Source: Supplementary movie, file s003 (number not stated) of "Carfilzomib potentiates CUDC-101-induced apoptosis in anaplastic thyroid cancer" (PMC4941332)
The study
The authors treat human anaplastic thyroid cancer cell lines with carfilzomib (a proteasome inhibitor), CUDC-101 (an inhibitor of histone deacetylases, EGFR and HER2), or both together, and examine cell number, cell cycle and cell death.

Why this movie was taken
It belongs to a set following 8505c cells in culture under four conditions: vehicle control, carfilzomib 6 nM, CUDC-101 0.8 µM, or both drugs at these doses. Which condition this file shows is not stated and is unsure; file order suggests one of the single-drug treatments, but this is not confirmed. Cells were plated in glass-bottomed dishes, and drug or vehicle was added 24 h later, just before imaging. It is a single panel of transmitted light (described as bright-field), with no fluorescent marker, taken with a 40x objective and 0.5x magnification changer. One image every 10 min for 48 h; each image may appear twice in the file. No clock or scale bar is visible.

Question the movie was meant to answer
How do the number, shape and condition of the cells change, if at all, over 48 h in this condition?

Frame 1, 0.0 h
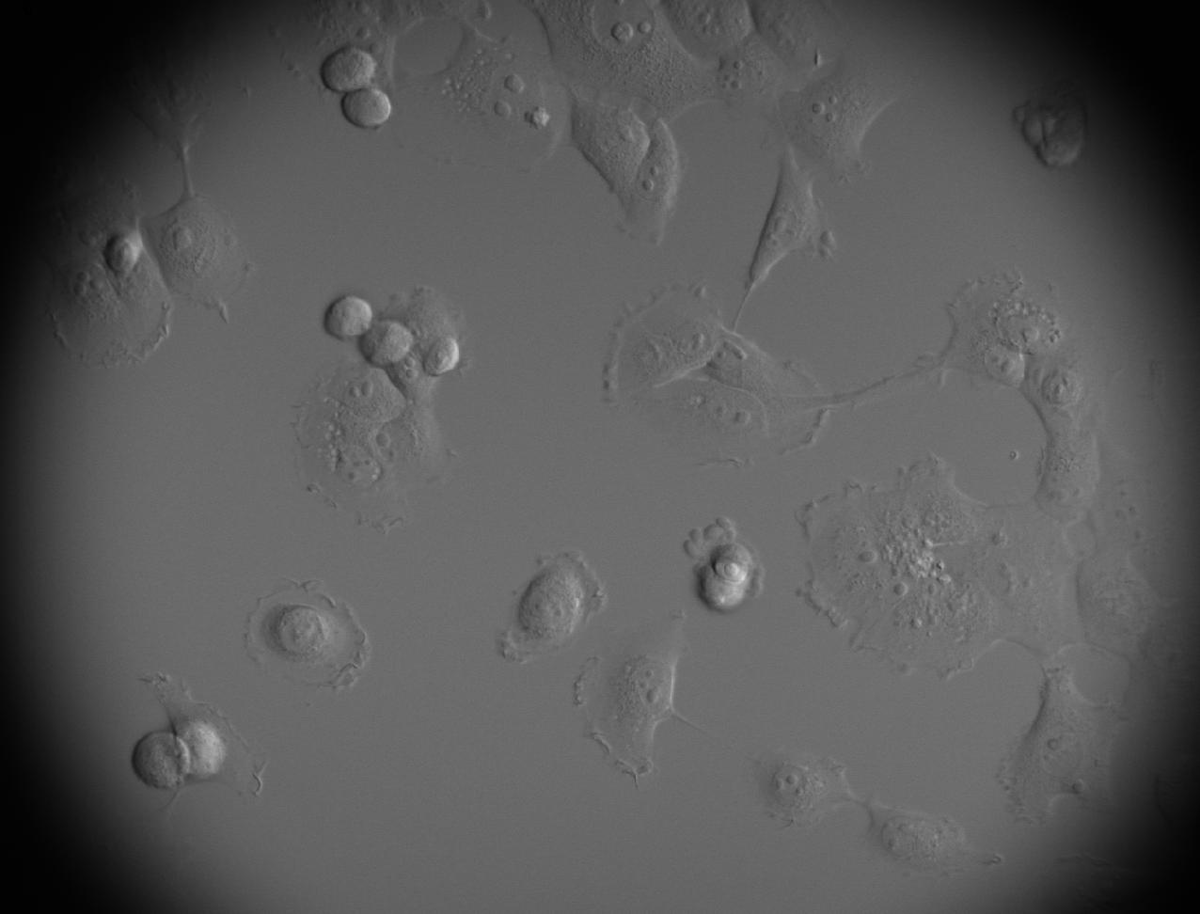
These are 8505c cells, a human anaplastic thyroid cancer line that grows attached to the glass, crawls on actin-driven lamellipodia and divides by rounding up, splitting and spreading again. Proliferation depends on timely protein destruction by the proteasome, which removes cyclins and cell-cycle inhibitors, and on growth signals such as those from EGFR and HER2; histone deacetylases help set which genes are expressed. The experiment asks what happens to division and survival when one or more of these is blocked, or none, since the condition here is uncertain.

At the start the culture is sparse and mostly well attached. Many cells are thinly spread, with ruffled margins and nuclei containing distinct nucleoli, and some keep contact through long, thin processes. One very broad cell holds a cluster of granules or vesicles at its centre, probably endosomes or lysosomes. Several cells are round and tall, some in touching pairs that could be newly divided daughters, though poorly attached or stressed cells would look similar. One compact cell in mid-field carries a cluster of bubble-like blebs and may be dying. Because drug or vehicle was added only just before imaging, this variety probably reflects the starting culture, and serves as the baseline.

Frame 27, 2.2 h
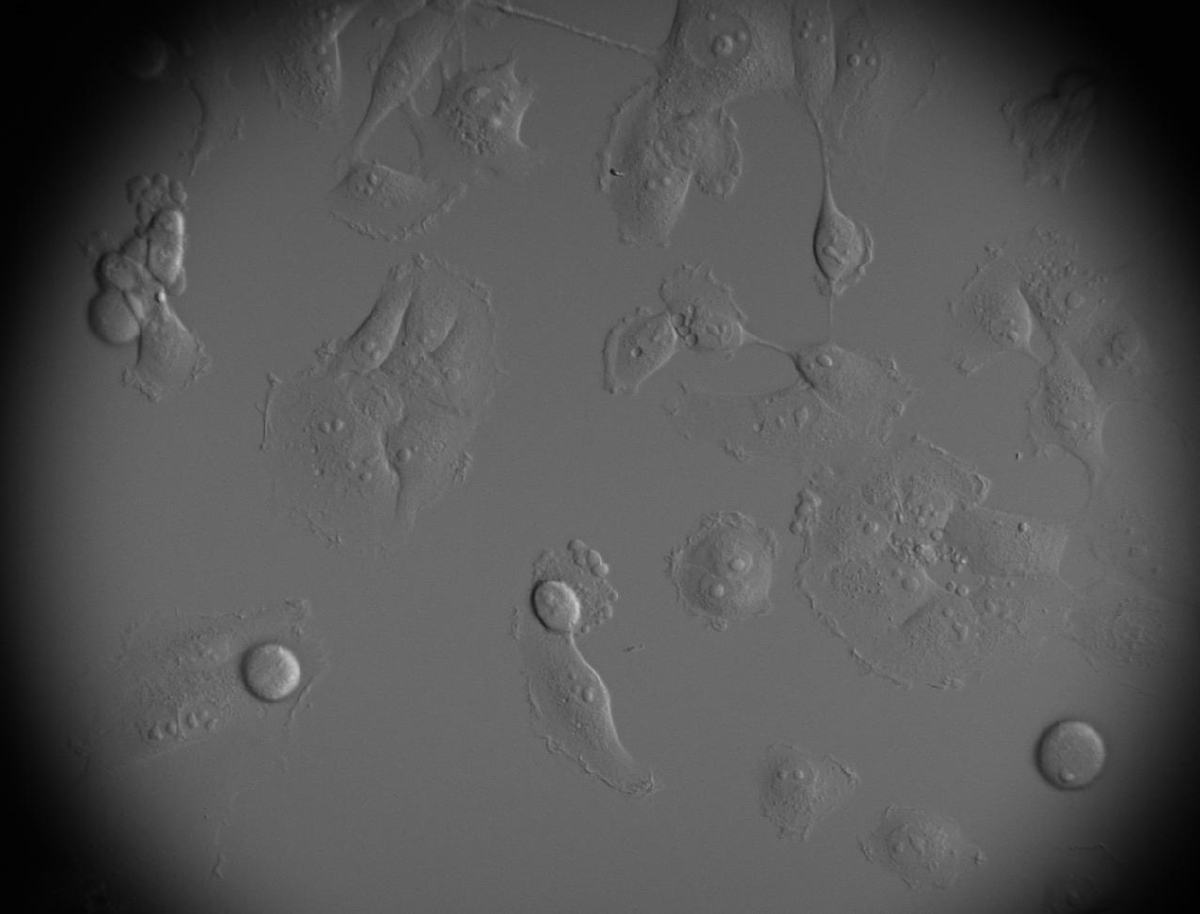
The culture is still cycling and crawling, and at two hours no drug effect is evident. Near the top, one spread cell rounded up within about 20 minutes, was a touching pair half an hour later, and had flattened by 1.8 h. That is a completed mitosis, so the proteasome-dependent destruction of securin and cyclin B, known to be needed for anaphase and mitotic exit, was still adequate there. The round pair at lower left spread almost at once, and the round cells beside the left-hand group settled into it, as newly divided daughters or reattaching cells would.

Two other flat cells, one at lower right and one at lower left, have since become smooth spheres, probably entering mitosis; division has yet to confirm this. The blebbing mid-field cell flattened into a spread cell with clear nucleoli, so my suggestion that it was dying was wrong. Blebs now mark a compact cell near it and a contracted clump at the left edge; cortical contraction alone could produce these, so they do not establish death.

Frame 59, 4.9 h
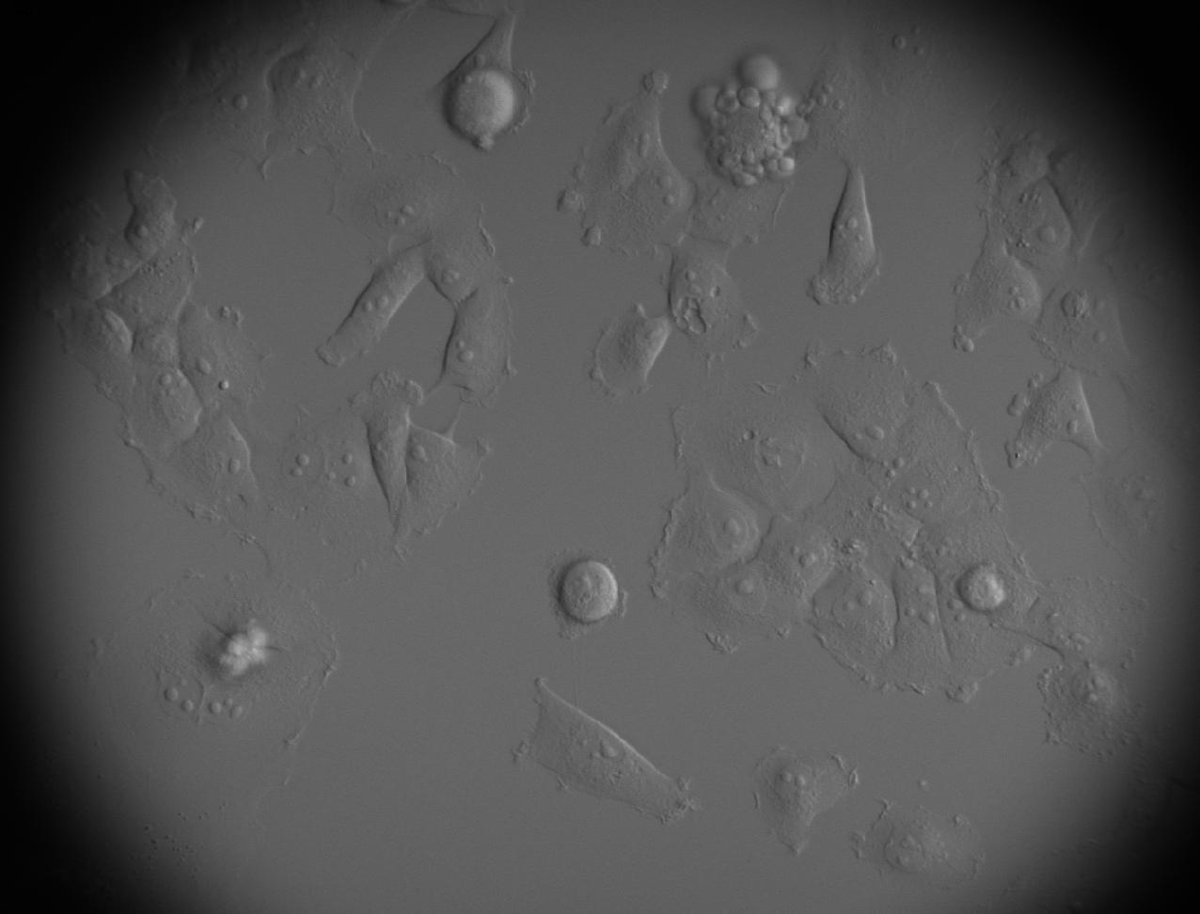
The culture is still dividing, but mitotic outcomes now differ. Both spheres flagged earlier divided: the lower-right one had split by 2.7 h and its daughters soon flattened, while the lower-left one split at about 2.8 h. The latter's daughters failed to spread and collapsed into a crumpled mass on the broad cell beneath, perhaps dying, or simply unable to reach the glass. Another cell at the edge of the right-hand island rounded by 3.8 h, was two bodies about 10 minutes later, and had one daughter flattening by 4.3 h, so anaphase and cytokinesis can still be fast. A cell near the top rounded before 2.6 h and is still undivided over two hours later. A mitotic delay is possible, but a single cell does not show a drug effect.

The large top-centre cell, still spread at 4.5 h, erupted in blebs around its whole edge within about 10 minutes and had contracted into a blebbing mass by 4.9 h. Apoptosis is likely, although the left-hand blebbing clump has since spread into a crawling sheet, so blebs alone remain poor evidence. Elsewhere actomyosin motility continues: the isolated round-edged cell joined the right-hand island, and gaps opened in the central group.

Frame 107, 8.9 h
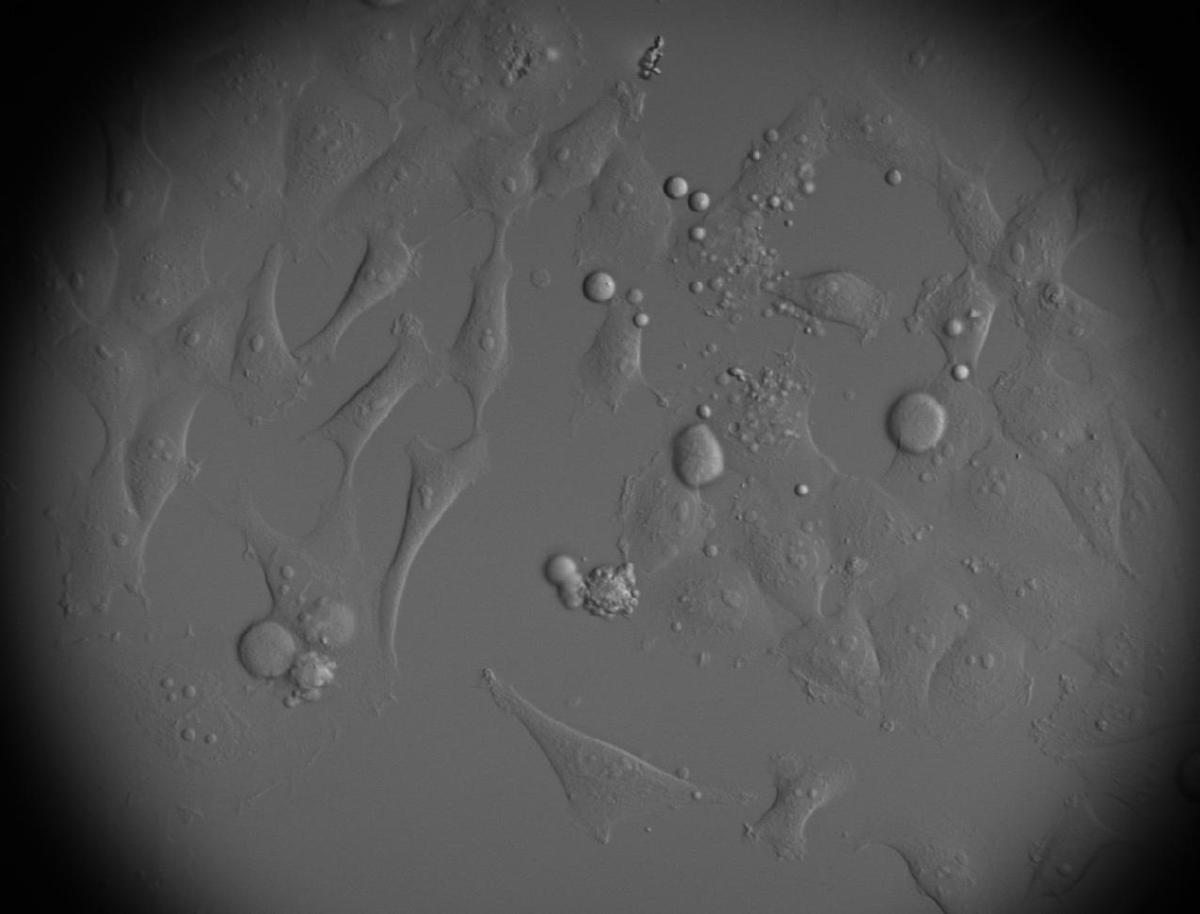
Cell death is now likely alongside continued crawling. The blebbing top-centre cell shed separate round bodies between 6.2 and 6.9 h, and by 7.5 h these lay scattered over its neighbours. This supports the apoptosis I suspected: in known cases, caspases cleave ROCK1, and the resulting actomyosin contraction drives blebbing (PMC8087448). Its core, however, smoothed into one large sphere by about 7.2 h and slid off over the sheet, so its end is not settled. Neighbours may engulf the smaller bodies, but uptake is not visible.

The mid-field sphere, already round at 4.9 h, showed no division and collapsed into blebs by 8.2 h and a crumpled cluster by 8.9 h. Death during prolonged mitosis fits, though rounding alone does not prove mitosis. The slow cell near the top also stayed round, then blebbed by 7.5 h; the granular patch now on a broad cell there could be its remains or the cell itself respread.

A spread centre-right cell drew in and became a sphere by 8.0 h, probably for mitosis. Of the two spheres touching at lower left, one rounded from a flat cell by about 8.4 h, and the other apparently smoothed out of the crumpled daughters, so they are not sisters and those daughters may not all be dead. Left-hand cells have stretched into spindles. Delayed division followed by death could reflect drug action, but without a control the cause stays open.

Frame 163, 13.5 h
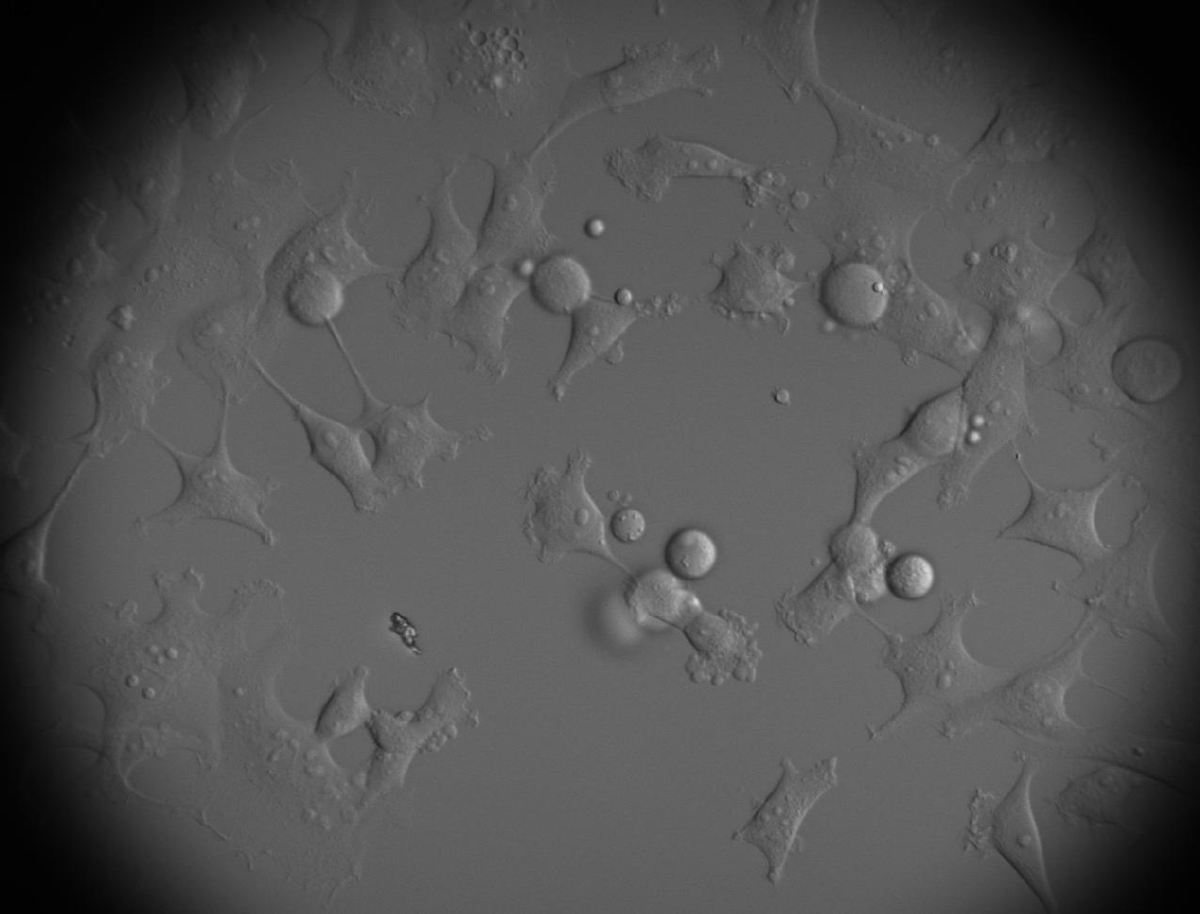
The culture is losing spread area while several cells still complete division. In the lower-left group, the sphere that had recently rounded became two bodies at 9.4 h, which respread by about 10 h. A second sphere, present by 11.2 h, split at 12.5 h into two daughters that are spreading by 13.5 h. A sphere that rounded out of the mid-field sheet by 10.5 h became two bodies at 12.2 h, one of which ruffled outward. Anaphase and mitotic exit therefore remained possible. The centre-right sphere instead stretched out with ruffled ends at 9.2 h, recoiled within about 10 minutes and settled as one mound, which fits failed cytokinesis or an aborted respreading.

The right-hand sheet pulled apart from about 11 h into narrow or star-shaped cells joined by thin tethers, and the cell-covered share of the field fell from about 77% at 8.2 h to 64%. Stronger actomyosin pull or weaker adhesion would do this, through drug stress or ordinary scattering. The broad mid-field cell drew in to a spindle by 12.8 h and then became the sphere at upper right.

Two presumed deaths are now open. The crumpled cluster smoothed into a persistent sphere, and the core left by the top-centre cell turned pear-shaped by 9.5 h and moved over its neighbours, as a surviving cell could. The lower-centre spindle rounded at 12.4 h and has since lifted out of focus, suggesting weak adhesion.

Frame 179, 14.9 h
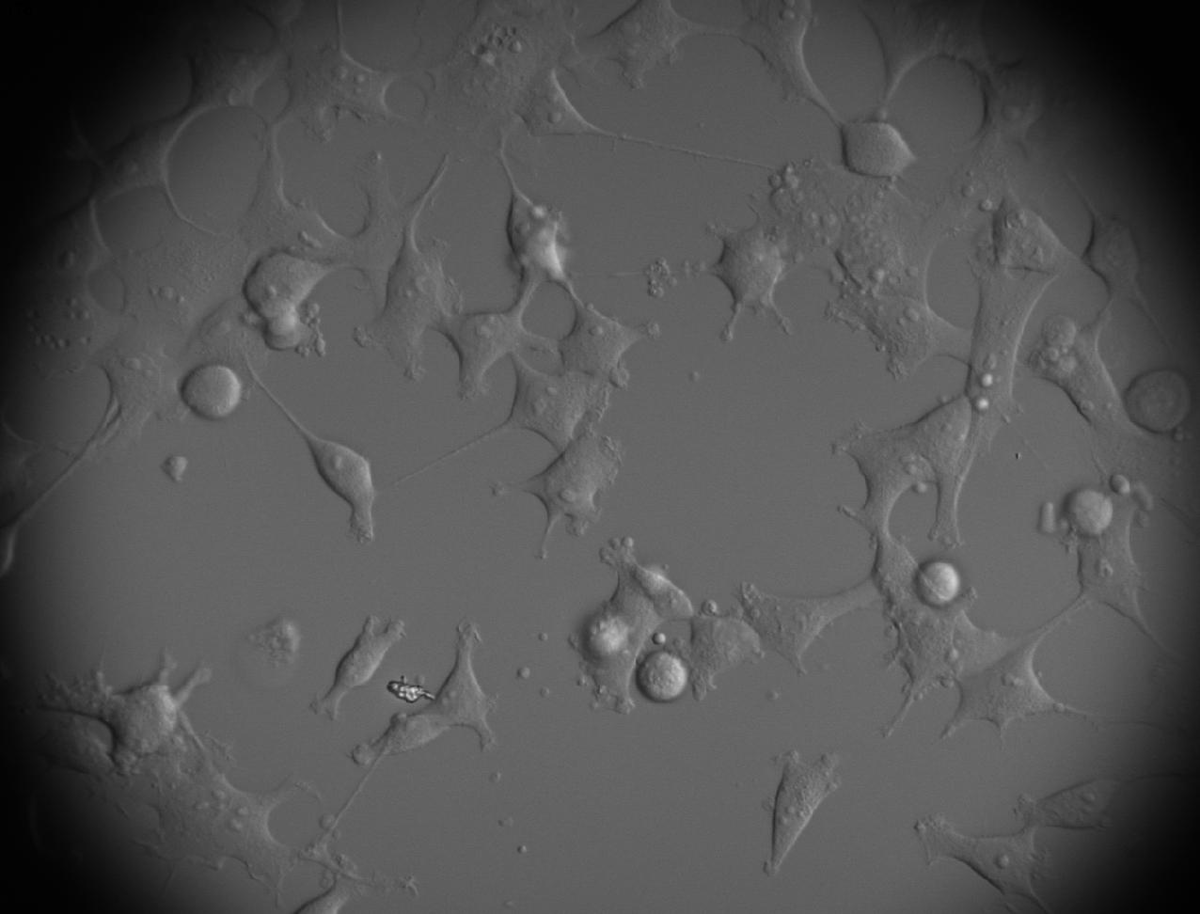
The culture is still entering and, in at least two places, probably completing mitosis, even as attached cells keep drawing in. The upper-right sphere elongated at 13.8 h, formed two lobes by 14.2 h and had flattened with ruffled edges by 14.9 h. That sequence fits anaphase and cytokinesis, although the daughters are hard to separate on the underlying sheet. The smooth upper-left sphere also furrowed, becoming two lobes by 14.4 h, and is now blebbing beside its neighbour, so cytokinesis is likely but its success is not. The star-shaped cell at left narrowed to a spindle and rounded between 14.6 and 14.9 h, probably entering mitosis.

Other outcomes are less clear. The right-hand star cell rounded by 13.8 h but was blebbing by 14.5 h, which could be cytokinesis, failed division or early death. The upper-central sphere shrank to a tall body on taut processes without a clear split and is now blebbing.

At top and lower left, cells retracted and gaps widened, consistent with high actomyosin tension or weakened adhesion. The central cluster, with the out-of-focus body still attached, became lobed at 13.7 h; some of its cells are respreading, but division there cannot be resolved.

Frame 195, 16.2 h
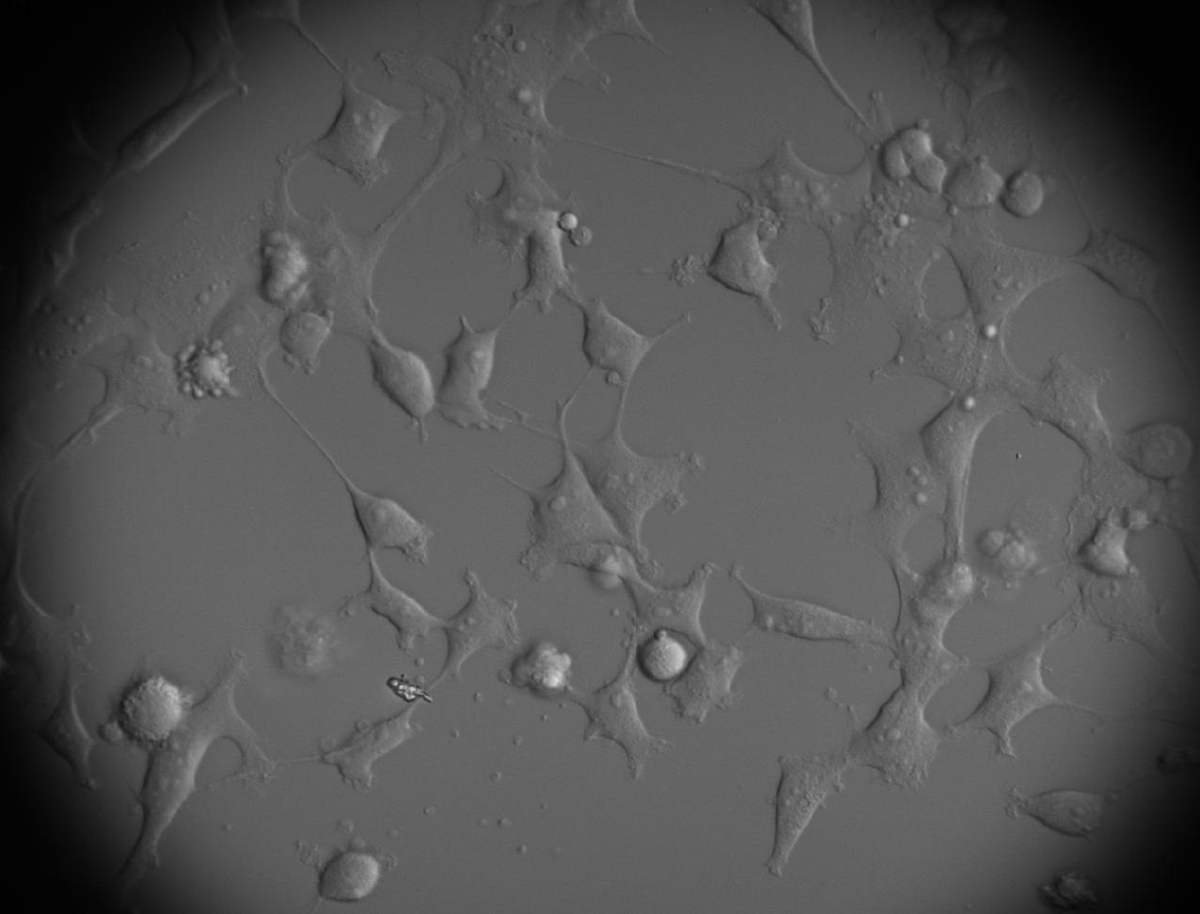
Death and division are now running side by side, and some cells are failing soon after they round up. The left-hand sphere I read as entering mitosis stayed smooth until 15.6 h, burst into blebs by 15.8 h and is now a small, knobbly body with no visible split. Apoptosis is likely, either from mitosis or with rounding as its first step. The compact upper-left cell above it crumpled similarly, while a smooth body beside it is respreading. Free, out-of-focus bodies now drift over the culture, so some cells or remnants have detached.

At upper right, a cell that had drawn into a wedge rounded by 15.2 h, cleaved unequally at 15.8 h, and its larger part then furrowed again, giving three lobes by 16.2 h. Multipolar division, or a division with strong cortical blebbing, could explain that. Its newly rounded neighbour was single at 16.0 h, squared off, and was a pair by 16.2 h, so a clear division took about 10 minutes there.

Two more cells have rounded at lower left, one with a rough, bleb-studded surface. The central sheet keeps loosening into tethered spindles and stars, although the left-hand spindle made new contacts below. The tall upper-central body has smoothed into a narrow, attached cell.

